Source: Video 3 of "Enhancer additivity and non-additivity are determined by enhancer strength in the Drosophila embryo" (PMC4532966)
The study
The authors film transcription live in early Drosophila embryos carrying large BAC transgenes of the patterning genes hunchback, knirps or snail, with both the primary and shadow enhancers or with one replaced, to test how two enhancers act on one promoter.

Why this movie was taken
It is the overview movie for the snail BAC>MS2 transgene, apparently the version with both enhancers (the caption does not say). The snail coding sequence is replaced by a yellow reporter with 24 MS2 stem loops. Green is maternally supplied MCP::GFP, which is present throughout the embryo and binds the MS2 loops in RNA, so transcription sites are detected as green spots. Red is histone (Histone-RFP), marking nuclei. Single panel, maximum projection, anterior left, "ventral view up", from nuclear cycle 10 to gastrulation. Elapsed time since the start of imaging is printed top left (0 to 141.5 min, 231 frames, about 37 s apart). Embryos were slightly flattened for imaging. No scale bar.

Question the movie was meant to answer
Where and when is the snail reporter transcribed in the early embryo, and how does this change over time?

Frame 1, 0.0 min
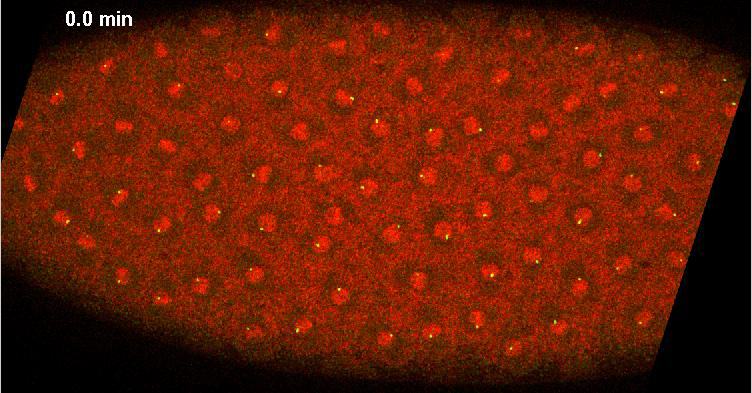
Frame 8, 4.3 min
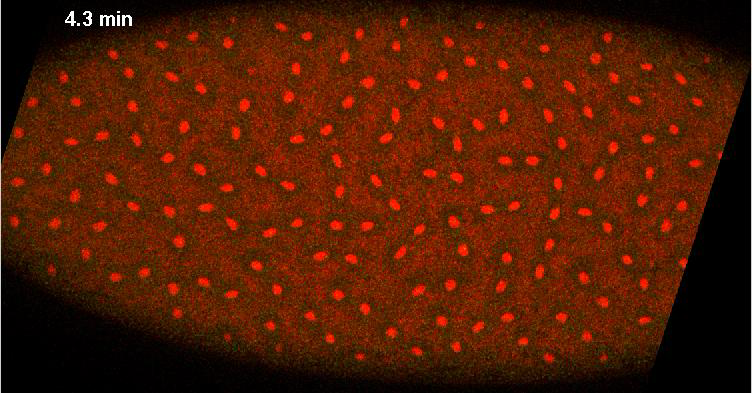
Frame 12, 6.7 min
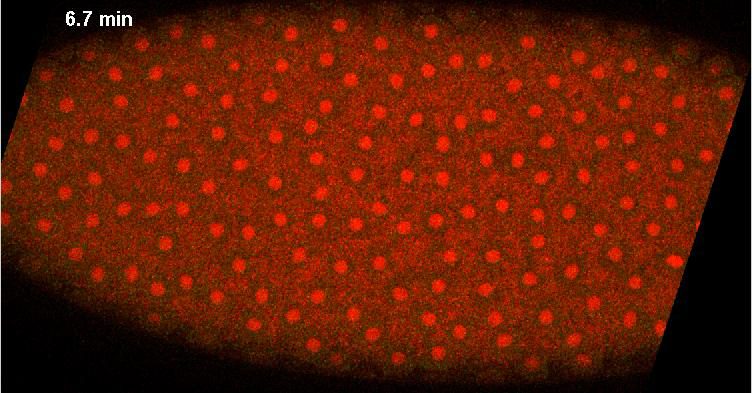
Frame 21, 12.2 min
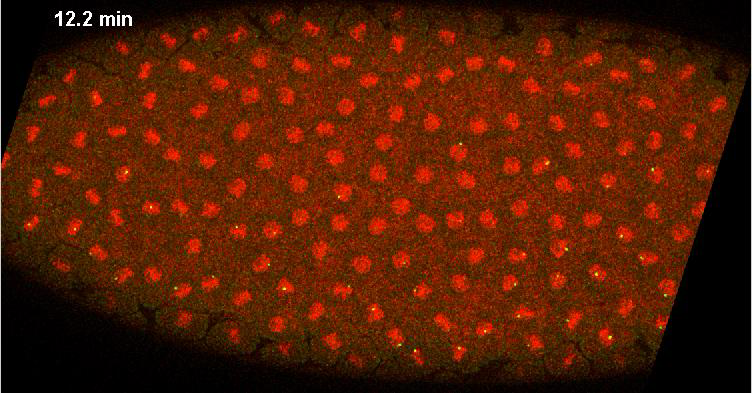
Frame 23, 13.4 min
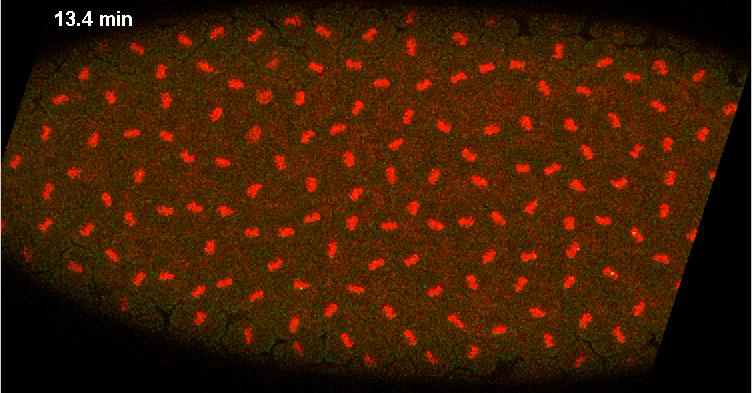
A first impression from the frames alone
Early snail reporter activity is non-monotonic: broad in cycle 10, sparse and flank-biased in cycle 11, then a dense ventral band in cycle 12. Seen: at 0 min about fifty of the widely spaced nuclei carry a spot, across the whole visible width and length. In the next interphase (11.6 min) nuclear number has nearly doubled, yet active nuclei are no more numerous and are concentrated on one flank. In cycle 12 over a hundred nuclei fire in a ventral band, with only rare spots beyond it, such as one far-dorsal anterior nucleus at 23.8 min. So the active fraction seems to fall before it rises, and territory later silent fires first. A Dorsal/Twist threshold alone would predict a ventral domain from the start. Inference: the first activity may be permissive, for example pioneer-driven by Zelda with weak Dorsal discrimination, and lateral repression or a Dorsal requirement is imposed a cycle later. A longer detection window in cycle 10 than in the roughly 3-4 min of cycle 11 could also lower the later fraction, but would not by itself explain the loss of symmetry.

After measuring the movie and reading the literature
Fly snail reporter starts broadly, then narrows ventrally
In the one fly embryo filmed, a snail reporter was active in 13 of 26 visible side nuclei at the end of nuclear cycle 10 but in only 3 of 43 in cycle 11, when activity had become almost wholly ventral; the cause was not tested.

In this one embryo the snail reporter begins broadly and becomes ventral one nuclear cycle later. The cause is untested: there is no second snail movie, no FISH and no Zelda or Dorsal perturbation here.

At 0 min, the end of nuclear cycle 10, 56 of 89 detected nuclei carry a green spot; in cycle 11, 48 of 145 at frame 20; in cycle 12, 133 of 286. The change is sharpest outside the later snail band: 13/26 nuclei are active in cycle 10, 3/43 in cycle 11 and 4/93 in cycle 12. Counting every nucleus that fires in at least two frames of cycle 11 leaves it at 3/42, so a short interphase is not the reason. Inside the band the fraction also dips (39/54, 48/92, 126/161), though I did not test that dip.

The spots are not noise. Anaphase and telophase frames give none or one, and 12 of the 13 outer spots sit at a visible nucleus. The hunchback movie is mostly anterior at this age (17 of 20 spots) and the knirps movie nearly empty. The embryo did not roll: 55 sister pairs lie within a few pixels of their mothers.

Several results go against the first reading. The 'flank' active in cycle 11 is the ventral side where the furrow later forms. Cycle 10 is not blind to the axis: the active fraction rises ventrally, and ventral spots outlast lateral ones as mitosis begins (34/50 against 6/24). What changes is a weak bias becoming strict. Spot brightness does not differ between the two territories. The dorsal half is out of view.

A uniform early activator is my preferred inference. Zelda binds both snail enhancers and times snail onset, and pair-rule genes also start broadly by cycle 10. But 36 putative Zelda sites in a 24-loop MS2 cassette caused early, transient, misplaced hunchback reporter expression. The hunchback and knirps movies argue that the cassette alone is not enough; it could still act with the snail promoter. A changing Dorsal gradient is also open.

The source paper plots snail in the central mesoderm in cycle 14 (Fig. 3C); keyword searches found nothing on snail in cycles 10-12. Its Fig. 5 snail panel was read only from the caption. A later study with this same reporter plots from cycle 12. What is left as new is a count in one embryo, one late cycle-10 frame and 26 outer nuclei. The decisive test is FISH for endogenous snail in cycle 10, beside a reporter with the Zelda-site-free cassette.

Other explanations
1. Zelda-like sites in the MS2 cassette (0.25). For: an hb-MS2 reporter was expressed in the posterior 'more heterogeneously and more transiently' than in the anterior, because of 36 putative Zelda sites in a 24-loop cassette; this construct also has 24 repeats. Against: the hb and kni BAC movies show few or no ectopic early spots, so the sna promoter would have to be a partner. Cassette sequence not compared.
2. Changing Dorsal gradient between cycles without a role for Zelda (0.2). Fits the slope already present in nc10; untested.
3. Single-embryo peculiarity or chance in 26 outer nuclei (0.1-0.2). p=0.0008 within the embryo, but n=1.
4. Rolling between cycles (below 0.05). Daughters lie where mothers were: median shift 1 px, 10-90% -2 to +4 px, 55 sister pairs; within nc11 median dy 0 over 130 of 150 tracked nuclei.
5. Detection window (below 0.05). nc10 is one late frame and nc11 is cumulative, which biases against the finding. nc9-early nc10 was not filmed, so how the nc10 pattern built up is unknown.
6. Mitotic timing as source of the nc10 ventral persistence: not excluded. Histone brightness was similar inside and outside (223 v 219 at frame 2), a coarse test.
7. Aggregates or noise (below 0.05): checks.

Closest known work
Nearest: PMC6221364 (Lucas 2018, opened by passages). hb-MS2 early posterior expression caused by Zelda acting through the MS2 cassette. Same: early, transient, heterogeneous expression outside the proper domain. Differs: hb, AP axis, small promoter reporter.
PMC3197689 (Nien 2011, opened by passages): pair-rule genes broad by nc10, refined later; Zelda binds sna enhancers and times sna onset. No broad lateral sna in nc10 found in those passages.
PMC11993255 (2025, opened by passages): uses this same sna-MS2 reporter with optogenetic Dorsal; plots nc12 onward in a ventral field; no nc10-11 pattern found.
PMC12135202 and PMC10629816, opened by passages: snail enhancers, no nc10-11 pattern found. PMC3616919, opened by passages: pre-cellular transcription, no sna passage returned.
PMC11574349: abstract only.
Left as new: the DV count of snail reporter activity in nc10 against nc11-12, in one embryo.

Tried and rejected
The first spot detector missed most spots because its timestamp mask removed bright pixels; corrected in a check, a check counts discarded. Bulk shift across mitosis was unreliable (22-46% matches, with apparent steps of -4 px in y) and was replaced by sister-pair midpoints; the 5-to-8 and 25-to-28 pairings scattered widely and were not used. The idea that nc10 firing is DV-blind was rejected. PubMed Central searches cannot exclude a report in papers outside the open collection.

